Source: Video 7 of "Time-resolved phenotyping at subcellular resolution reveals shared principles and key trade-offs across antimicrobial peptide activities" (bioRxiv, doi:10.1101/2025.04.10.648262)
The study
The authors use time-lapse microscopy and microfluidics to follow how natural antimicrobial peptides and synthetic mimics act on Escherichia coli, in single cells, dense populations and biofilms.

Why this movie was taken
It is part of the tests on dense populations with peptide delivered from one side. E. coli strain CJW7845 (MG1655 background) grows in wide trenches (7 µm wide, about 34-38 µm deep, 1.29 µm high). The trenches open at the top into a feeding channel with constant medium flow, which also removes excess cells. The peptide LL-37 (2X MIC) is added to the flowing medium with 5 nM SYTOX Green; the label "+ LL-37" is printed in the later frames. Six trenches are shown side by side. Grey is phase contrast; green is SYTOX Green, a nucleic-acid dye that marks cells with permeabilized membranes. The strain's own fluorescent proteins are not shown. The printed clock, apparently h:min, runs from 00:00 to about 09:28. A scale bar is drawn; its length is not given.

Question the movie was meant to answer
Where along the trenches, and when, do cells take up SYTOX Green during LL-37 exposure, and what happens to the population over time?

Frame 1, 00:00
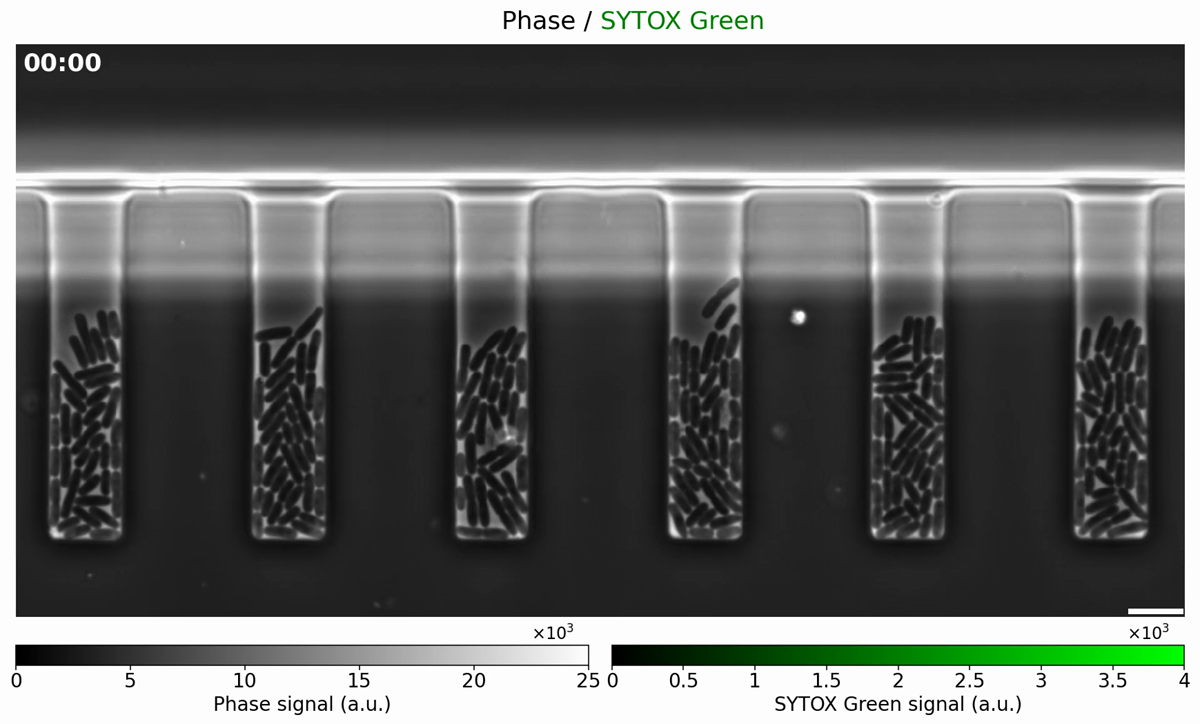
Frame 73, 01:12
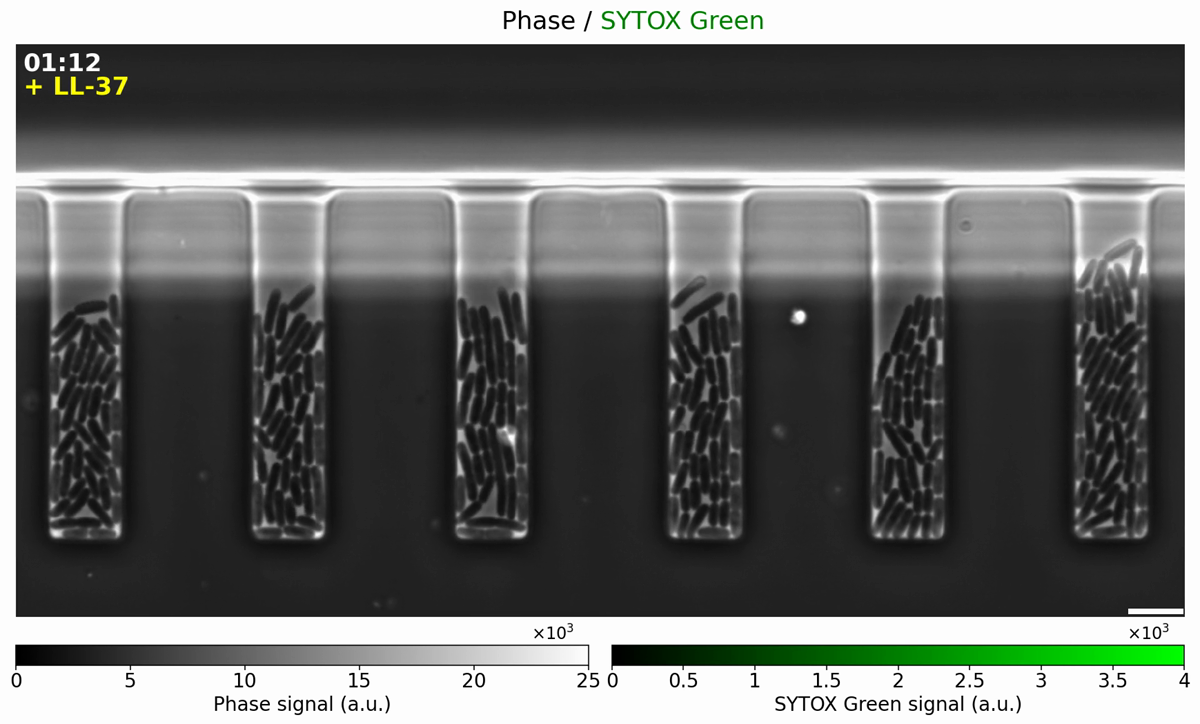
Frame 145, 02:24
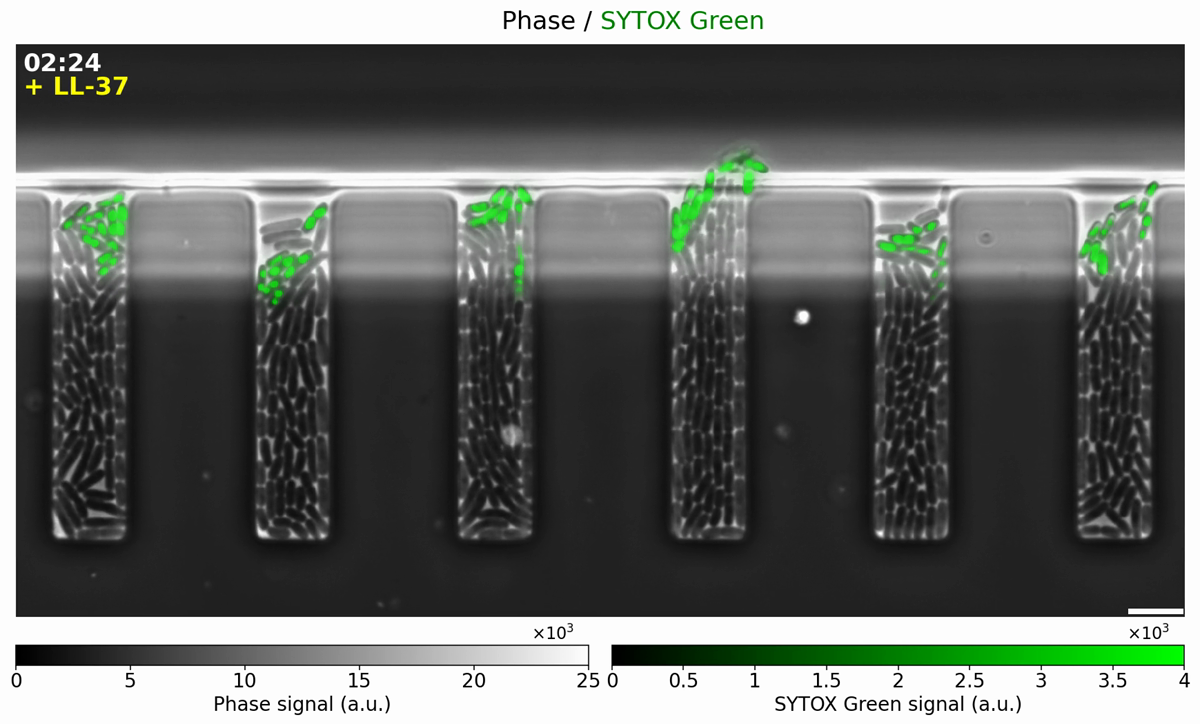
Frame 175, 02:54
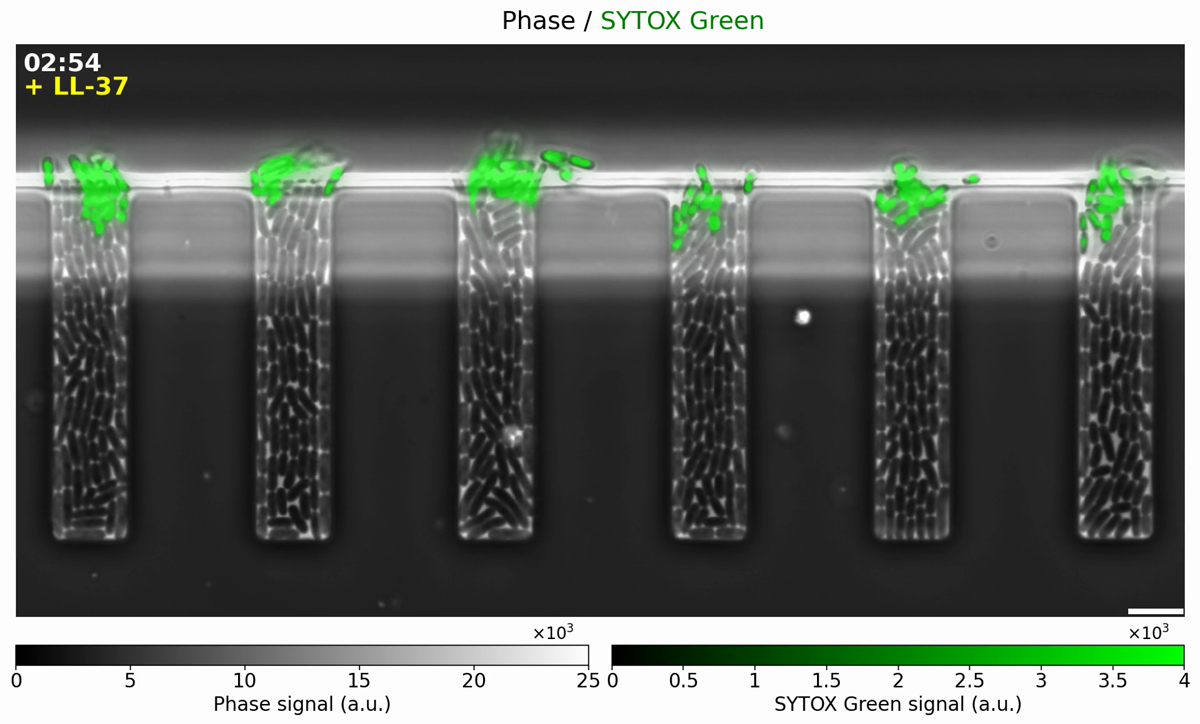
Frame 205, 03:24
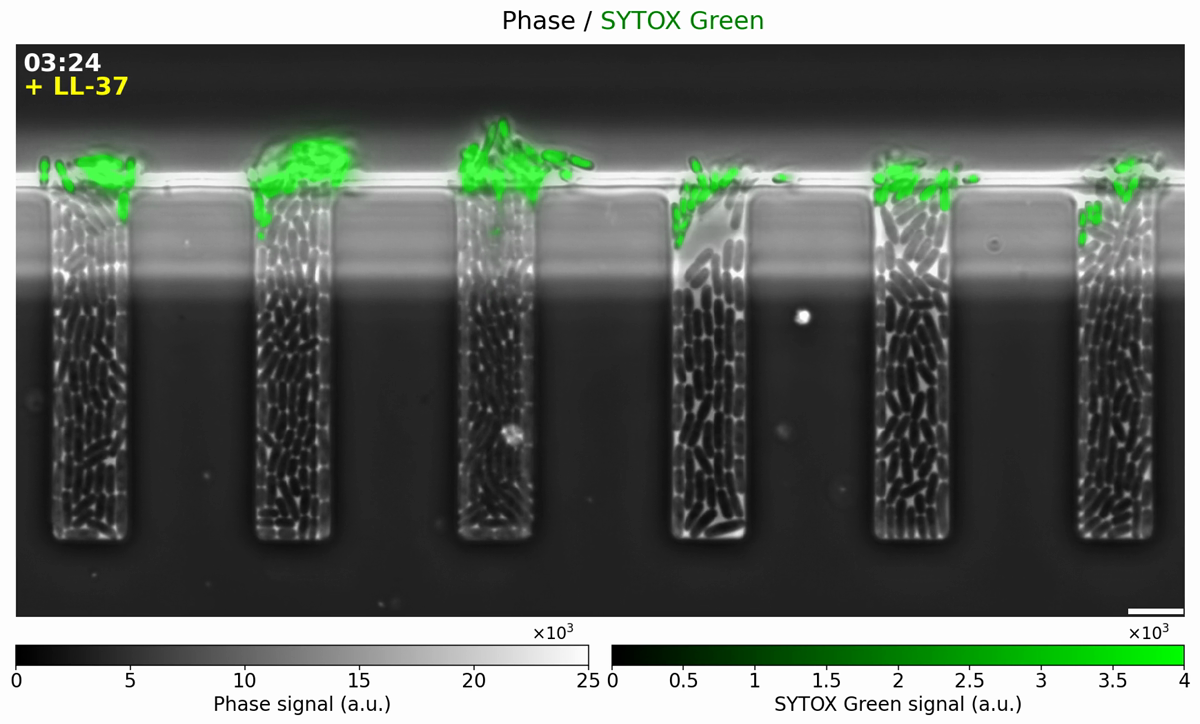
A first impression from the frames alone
Inner E. coli become short, nearly ovoid rods and grow more slowly while staying SYTOX-negative. Seen: the inner cells are long rods at 00:00-01:12. After the caps form they are clearly shorter, and by 07:16-09:28 many look stubby. My summary measurements gave the longest tenth of measurable inner rods as above about 4.2 µm at the start and about 2.4 µm from 03:00, with outward stretching falling from about 1.0 to 0.55 per hour. Established: E. coli divides at a smaller size when nutrients limit growth. Inference: the survivors enter a slower, small-cell state. Nutrient depletion or compression behind the mouth could cause it, and sublethal LL-37 might add to it. SYTOX exclusion therefore hides a physiological change in the 'unaffected' population, and slower growth would also weaken the expulsion that protects it.

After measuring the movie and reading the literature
Bacteria behind the dead plug shrink and slow
In six of six trenches, bacteria sheltered behind a plug of peptide-killed cells stayed unstained but became about a third shorter and, pooled over trenches, grew at about half speed over nine hours; the cause is untested, with crowding and poorer feeding the likeliest.

The deciding control, an untreated and equally full trench, does not exist among these movies, so what follows establishes a change in the cells and not its cause.

When LL-37 meets a packed trench of E. coli, the outermost cells take up SYTOX and form a plug. Are the unstained cells behind it unchanged? In six of six trenches they are not, although the first reader's timing and wording need correcting.

Growing cells press against the plug, the image blurs as rods tilt or overlap, then the plug gives and the cells relax. Squeezed frames make rods look too short: apparent length rose in 41 of 46 bursts and fell in 4. Much of the 'short by 03:00' result is this artefact. In the loosest frames only, median length still falls from 2.75 µm in the first hour to 2.35 at three to four hours and 1.83 at the end, width from 0.90 to 0.81 µm, and area by 42%. After none of 22 late bursts did length regain its first-hour range, and late relaxed trenches show small rods lying flat. They are still rods, with aspect ratio 2.3. Pooled elongation of matched cells falls from 0.87 to 0.44 per hour.

With CecA the change is weaker: five of six trenches shorten, 2.74 to 2.23 µm pooled, and elongation falls from 0.95 to 0.62 per hour. One Tac1 trench goes from 2.94 to 1.94 µm and back to 2.27. LL-37 itself is therefore not required.

My best guess is crowding-linked limitation as plugged trenches fill (about 50%, inferred), because slow-growing E. coli are smaller (established). Several measurements count against a simple version: no depth gradient, and CecA cells lost area for hours while area growth barely changed. Pressure is the main rival, but packing did not predict final length, with few trenches, and tight frames did not grow clearly slower. Direct LL-37 action is less likely, since peptide is held at the front. Device drift remains open: some decline preceded the caps, and nearly cap-free Mag2 also darkens in the paper's kymograph.

The paper plots the slowdown in Figures 5D and S8A and says underlying growth is not impacted. No passage I retrieved reports smaller inner cells. The nearest paper opened describes crowded uropathogenic E. coli becoming short and coccoid inside host cells. What is left as new is a modest caution: in these trenches, dye exclusion did not mean unchanged cells.

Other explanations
(a) Growth-induced pressure behind the cap, about 22%. For: 46 squeeze-and-burst events in LL-37, weaker texture swings in CecA by eye (bursts not counted there); LL-37 shrinks more. Against: late elongation does not fall with tightness (tight 0.40±0.09, middle 0.56±0.06, loose 0.47±0.03 per h); packing does not predict final length (Spearman 0.26 over 12 trenches, -0.20 in LL-37, -0.26 in CecA, none significant; only 6 trenches each); the repeatedly flushed Tac1 trench shrinks.
(b) Sublethal LL-37 reaching inner cells, about 10%. For: larger effect than with CecA. Against: the Tac1 trench shrinks; LL-37 is held at the front in the 30°C images, though faint peptide could be missed; no depth gradient in length.
(c) Device or culture drift, or light exposure, about 15%. For: decline starts within two to three hours in all three long movies, partly before caps; nearly cap-free Mag2 also darkens in the paper's kymograph. Against: CecA changes much less on the same clock. Not excluded.
(d) Pure tilt/overlap artefact, about 3%: explains the abrupt change near 03:00, not the 0 of 22 late recoveries.

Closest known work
Nearest opened: PMC12407437 (passages): UPEC divide into small coccoid cells in crowded host cells, slightly narrower, with nutrient limits and confinement proposed; it cites Le Blanc et al. 2024 bioRxiv, microfluidic confinement shortening UPEC (not opened; not found by search). Same: dense confined E. coli shorten while still dividing. Differs: pathogen, no peptide, no dead-cell plug. Left as new: only the measurement that SYTOX-negative K-12 survivors behind a peptide-made plug shrink and slow.
PMC6173693 (passages opened): confined UPEC chambers with nutrient and growth gradients, stress, slower interior growth and limited antibiotic protection; no cell-size result found in the passages read.
PMC4471898 (passages opened): E. coli squeezed from above become flat and wide with unchanged growth; here cells narrow and slow.
PMC5938360 (abstract only): E. coli in mother-machine channels become narrower and longer.
PMC3723540 (abstract only): growth rate and nutrients set E. coli size, the ordinary explanation.

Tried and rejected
First segmentation over-split long rods; merging changed. PIV fitted through the floor gave too low a rate (0.52 to 0.24 per h), as static edges lock the deepest strips; replaced by slopes with intercept, a synthetic test and matched cells. Looked for and not found: depth gradient in length, packing-length correlation, faster late growth in looser frames, lengthening in every burst (4 of 46 shortened), shortening in every CecA trench (5 of 6). Spot-based drift measurement failed; trench centres fitted instead. The Tac1 scale-bar measurement caught another object, so 56 px was read by eye and only relative changes are safe. Nucleoid number and true cell volume cannot be measured in Video 7.

